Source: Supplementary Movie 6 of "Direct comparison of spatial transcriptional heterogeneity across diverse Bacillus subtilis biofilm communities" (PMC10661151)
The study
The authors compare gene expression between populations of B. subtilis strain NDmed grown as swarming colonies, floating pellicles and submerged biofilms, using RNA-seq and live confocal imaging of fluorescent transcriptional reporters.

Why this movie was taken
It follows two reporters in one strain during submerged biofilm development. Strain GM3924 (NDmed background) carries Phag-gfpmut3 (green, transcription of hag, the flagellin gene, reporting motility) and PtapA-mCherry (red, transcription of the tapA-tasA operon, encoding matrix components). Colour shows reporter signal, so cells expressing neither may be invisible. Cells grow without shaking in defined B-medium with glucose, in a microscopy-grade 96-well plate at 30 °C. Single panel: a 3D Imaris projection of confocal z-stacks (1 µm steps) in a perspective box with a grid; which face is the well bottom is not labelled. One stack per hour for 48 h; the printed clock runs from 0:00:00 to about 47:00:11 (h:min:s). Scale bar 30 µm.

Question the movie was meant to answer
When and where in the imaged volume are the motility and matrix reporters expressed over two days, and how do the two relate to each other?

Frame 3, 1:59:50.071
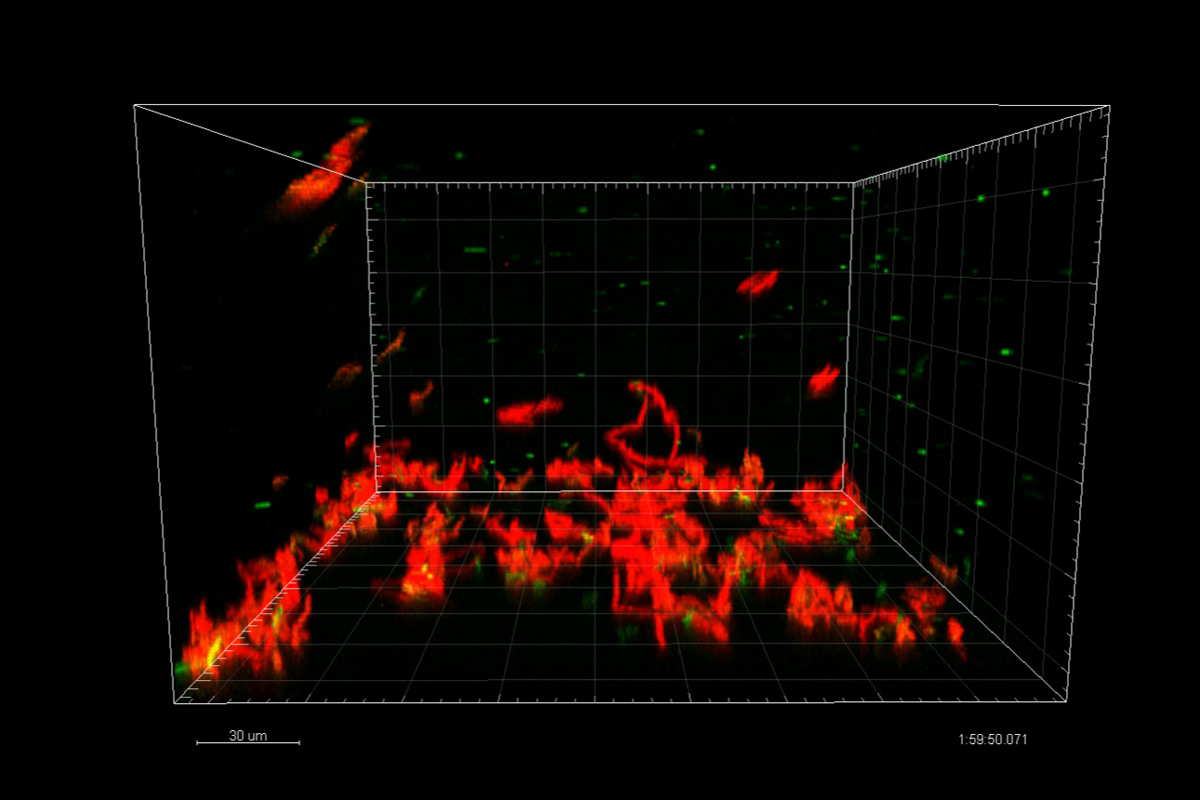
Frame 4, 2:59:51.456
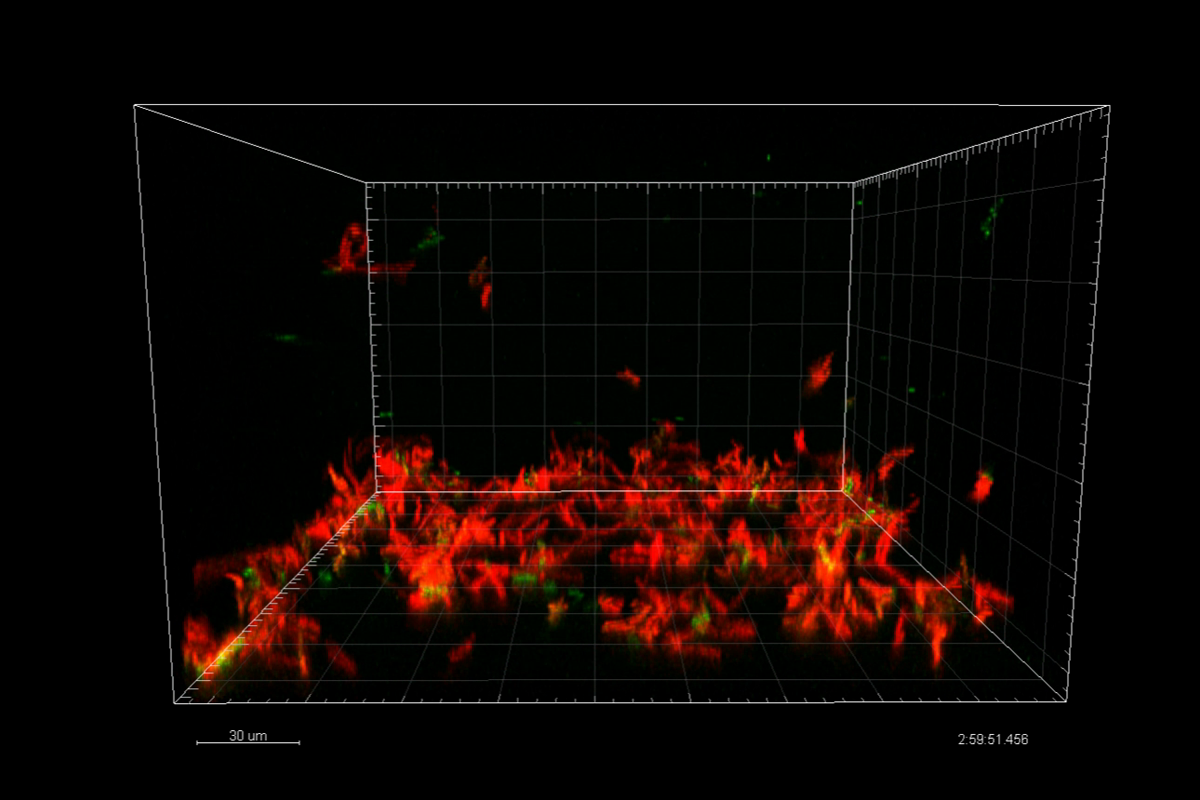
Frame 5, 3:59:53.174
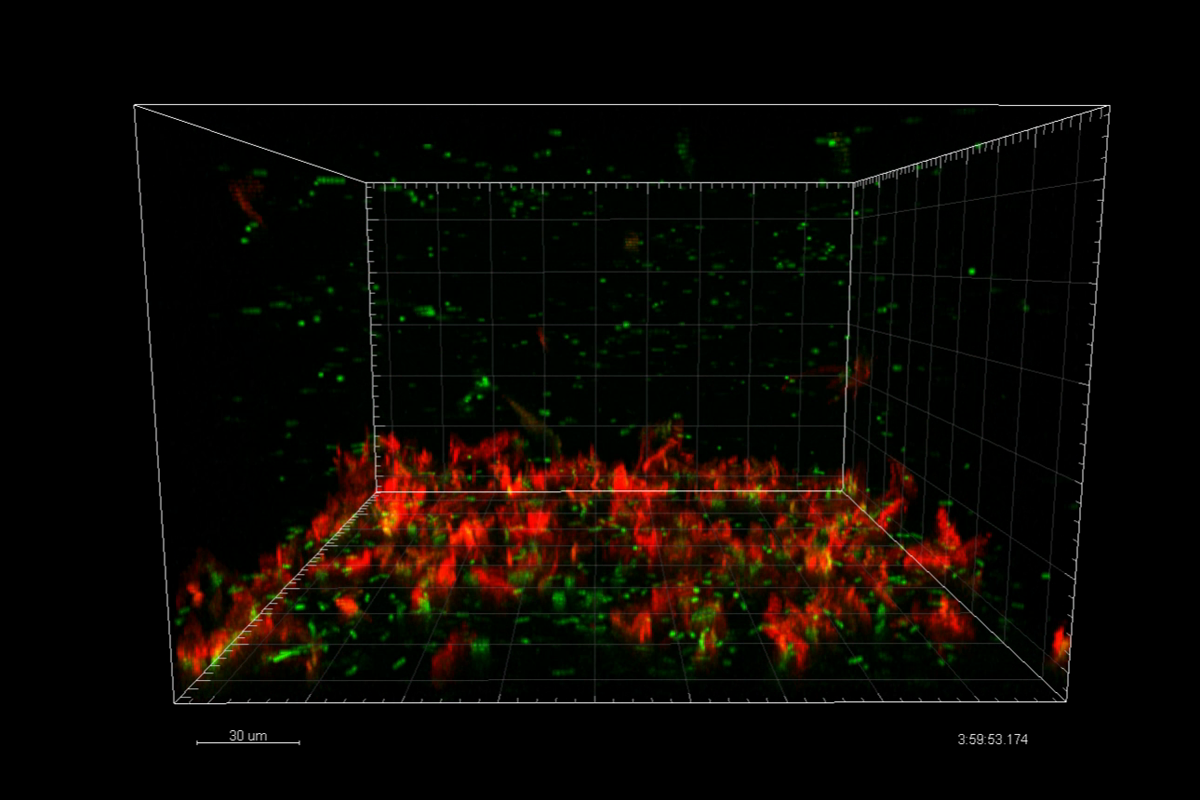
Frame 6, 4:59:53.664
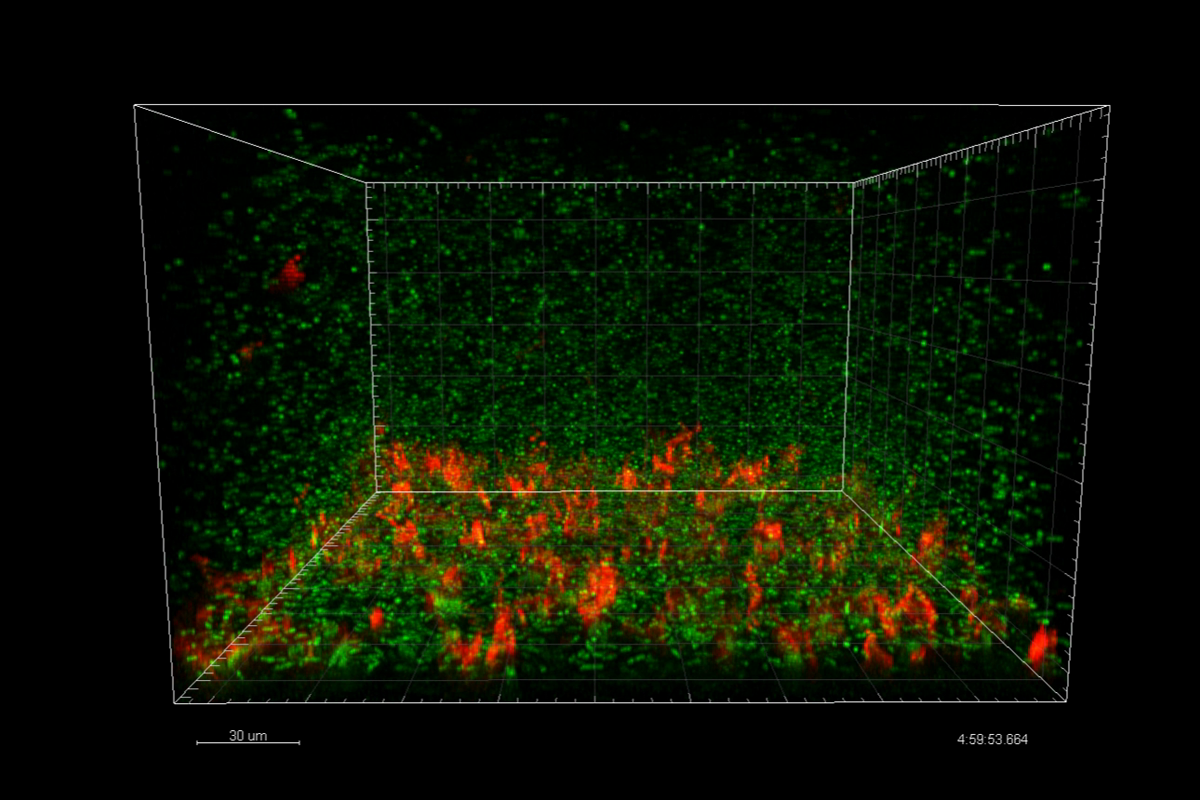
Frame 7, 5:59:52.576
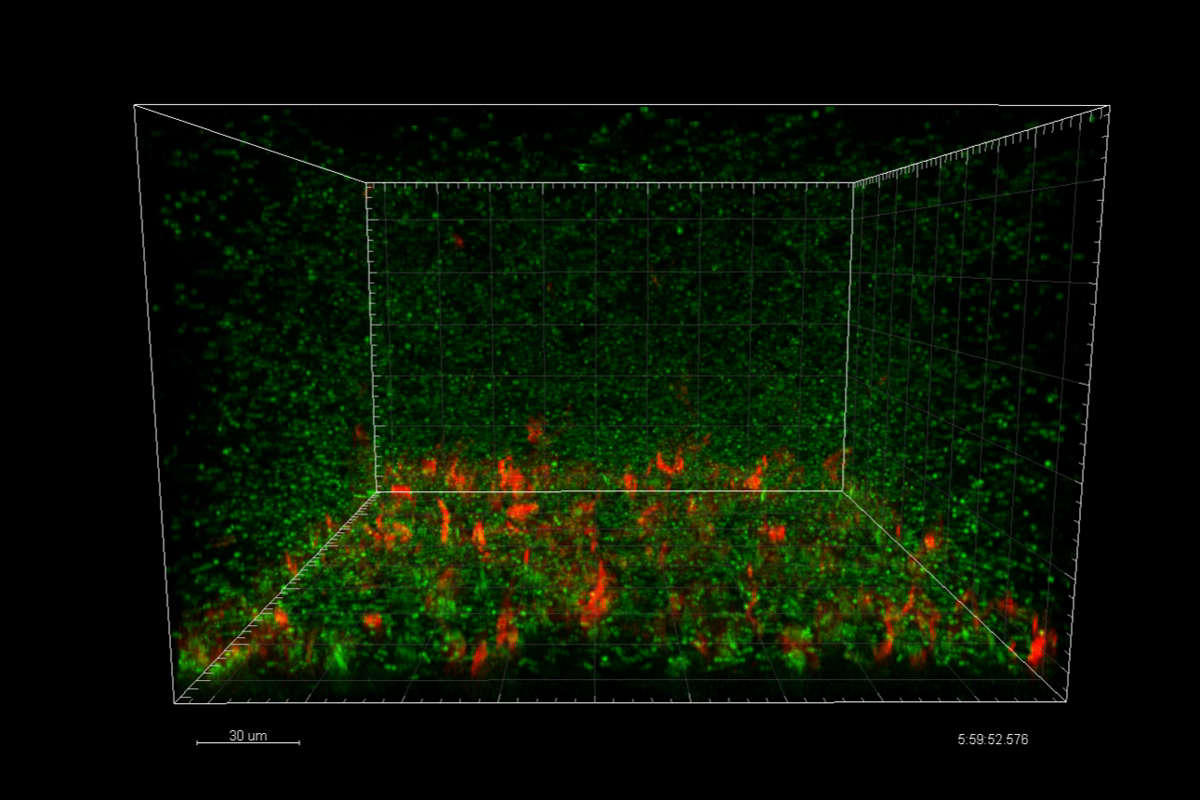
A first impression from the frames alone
Hag-positive single cells nearly vanish at 3 h, return at 4 h and fill the volume at 5 h. The frames show almost no suspended hag-positive cells at 3 h, roughly the starting density at 4 h, and a dense suspension at 5 h. Both rises are too steep for division alone. The notes report a similar low and surge in the companion movie, whose GFP is not driven by hag, which favours a change in cell number. One possibility is a coordinated attach-then-release cycle as the inoculum leaves lag phase. Another is a swarm front or oxygen-seeking (aerotactic) band crossing the field. The source of the cells is unexplained.

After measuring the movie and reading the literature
Swimming bacteria vanish, then flood the liquid
In one well, free bacteria reporting flagellin expression almost disappear from the imaged liquid by three hours and fill it by five, an event the authors already attribute to bottom-attached chains breaking up into swimmers as oxygen runs out, although these hourly images do not show that step.

The release of cells from chains is not seen in any frame, and the tests that would decide it (minute-scale imaging, a constitutive marker in this strain, a motility mutant) cannot be run on hourly projections. What is seen, in one well, is this: suspended hag-reporting spots fall from 202 to 145, 52 and 9 over three hours, then return to 188 and reach at least 872. Three thresholds agree. Red chains are sharp in the 3 h stack, nothing is saturated and no frame repeats, so the change is not a focus or display fault. The first reader's near-disappearance at 3 h is the end of a steady decline. That the rise outpaces division is inferred.

The base changes too. Matrix-reporting area peaks at 26% at 3 h and is 7% by 7 h; green area goes from 1% to 22% between 3 and 5 h. Green rods lie among the red chains at 4 h. This fits chains switching to motility, but reporter shut-off with dilution would also remove red.

The companion movies are mostly against a general rule. The low and surge recur in 1 of 5 opened, 1 of 4 testable. Movie 5, whose GFP is not driven by hag, goes from 133 to 43 at 4 h and 282 at 5 h, so induction alone does not suffice there; yet its base keeps growing, so the chains do not simply empty into the liquid. Movie 4 rises from the start, Movie 8 rises to 5 h and drops at 6 h, Movie 10 shows no clear event and Movie 9 is too dim. In the main movie, counts at 4 h show no clear gradient from the base.

The paper already contains the finding. Its Discussion cites this movie for cells that adhere, form chains and suddenly fragment to motile cells with oxygen depletion. Supplementary Fig. 10 plots the jump, replicate kymographs repeat the band, and oxygen reaches zero at about 4-5 h. The authors themselves withdrew the motility claim for Movie 5 because hourly frames cannot show it.

So "unexplained" is wrong: attach-then-release is the published reading, and I give it about 0.6 for the surge here. Induction in dark cells (0.18) and oxygen-seeking immigration (0.15) remain possible. The cause of the 0-3 h decline is untested. A cell-to-chain-to-cell sequence is also summarised for pellicles. What is left as new is the counts and the early decline, so interest is low.

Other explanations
1. Hag induction in cells already present but dark, 0.18: no constitutive marker in this strain, so it cannot be excluded here; Movie 5 speaks against it as the whole story. 2. Immigration of oxygen-seeking swimmers from elsewhere in the well, 0.15: timing fits oxygen loss and the whole depth fills in one step without a clear base gradient at 4 h; against, movement up the oxygen gradient should empty the bottom, and no band is seen. 3. Local drift or a swarm front, 0.03: the surge band recurs in the published replicates. 4. Focus, saturation, repeat or display artefact, 0.02: sharp red channel in the same stacks. 5. Division alone, 0.02: too steep, by inference.

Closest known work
PMC10661151, opened: same movie and the same explanation; what is left is only the spot counts and the 0-3 h decline. Its reference 36, known here only as cited in the source (not found in searches 25, 26, 30, 31, 35): same adhesion, chain and fragmentation sequence in rich medium. PMC6499031, opened, the nearest other paper: summarises Kobayashi 2007, where swimming cells form chains at 6 h, woven strings at 8 h and separate into cells again within 10 h; it concerns the liquid under pellicles and other strains, not a submerged base. Kobayashi 2007 (PMC1913431) was not available. PMC9005697, opened: cells redistribute towards surface and bottom before pellicle formation; no early hag low in the passages read.

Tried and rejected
Focus loss, saturation, repeated frames and a single bad stack. Mean green alone: background of about 2 units, so spot counts at three thresholds were preferred. Movie 10 as a dye-based cell count: streaky rendering and doubled frames. Also noted: the published hag kymograph has sharp full-depth steps near 9, 22 and 34 h, whereas column green in the movie declines smoothly from 6 h and is flat near 7 units from 20 to 30 h; thresholding in the kymograph is possible but untested.

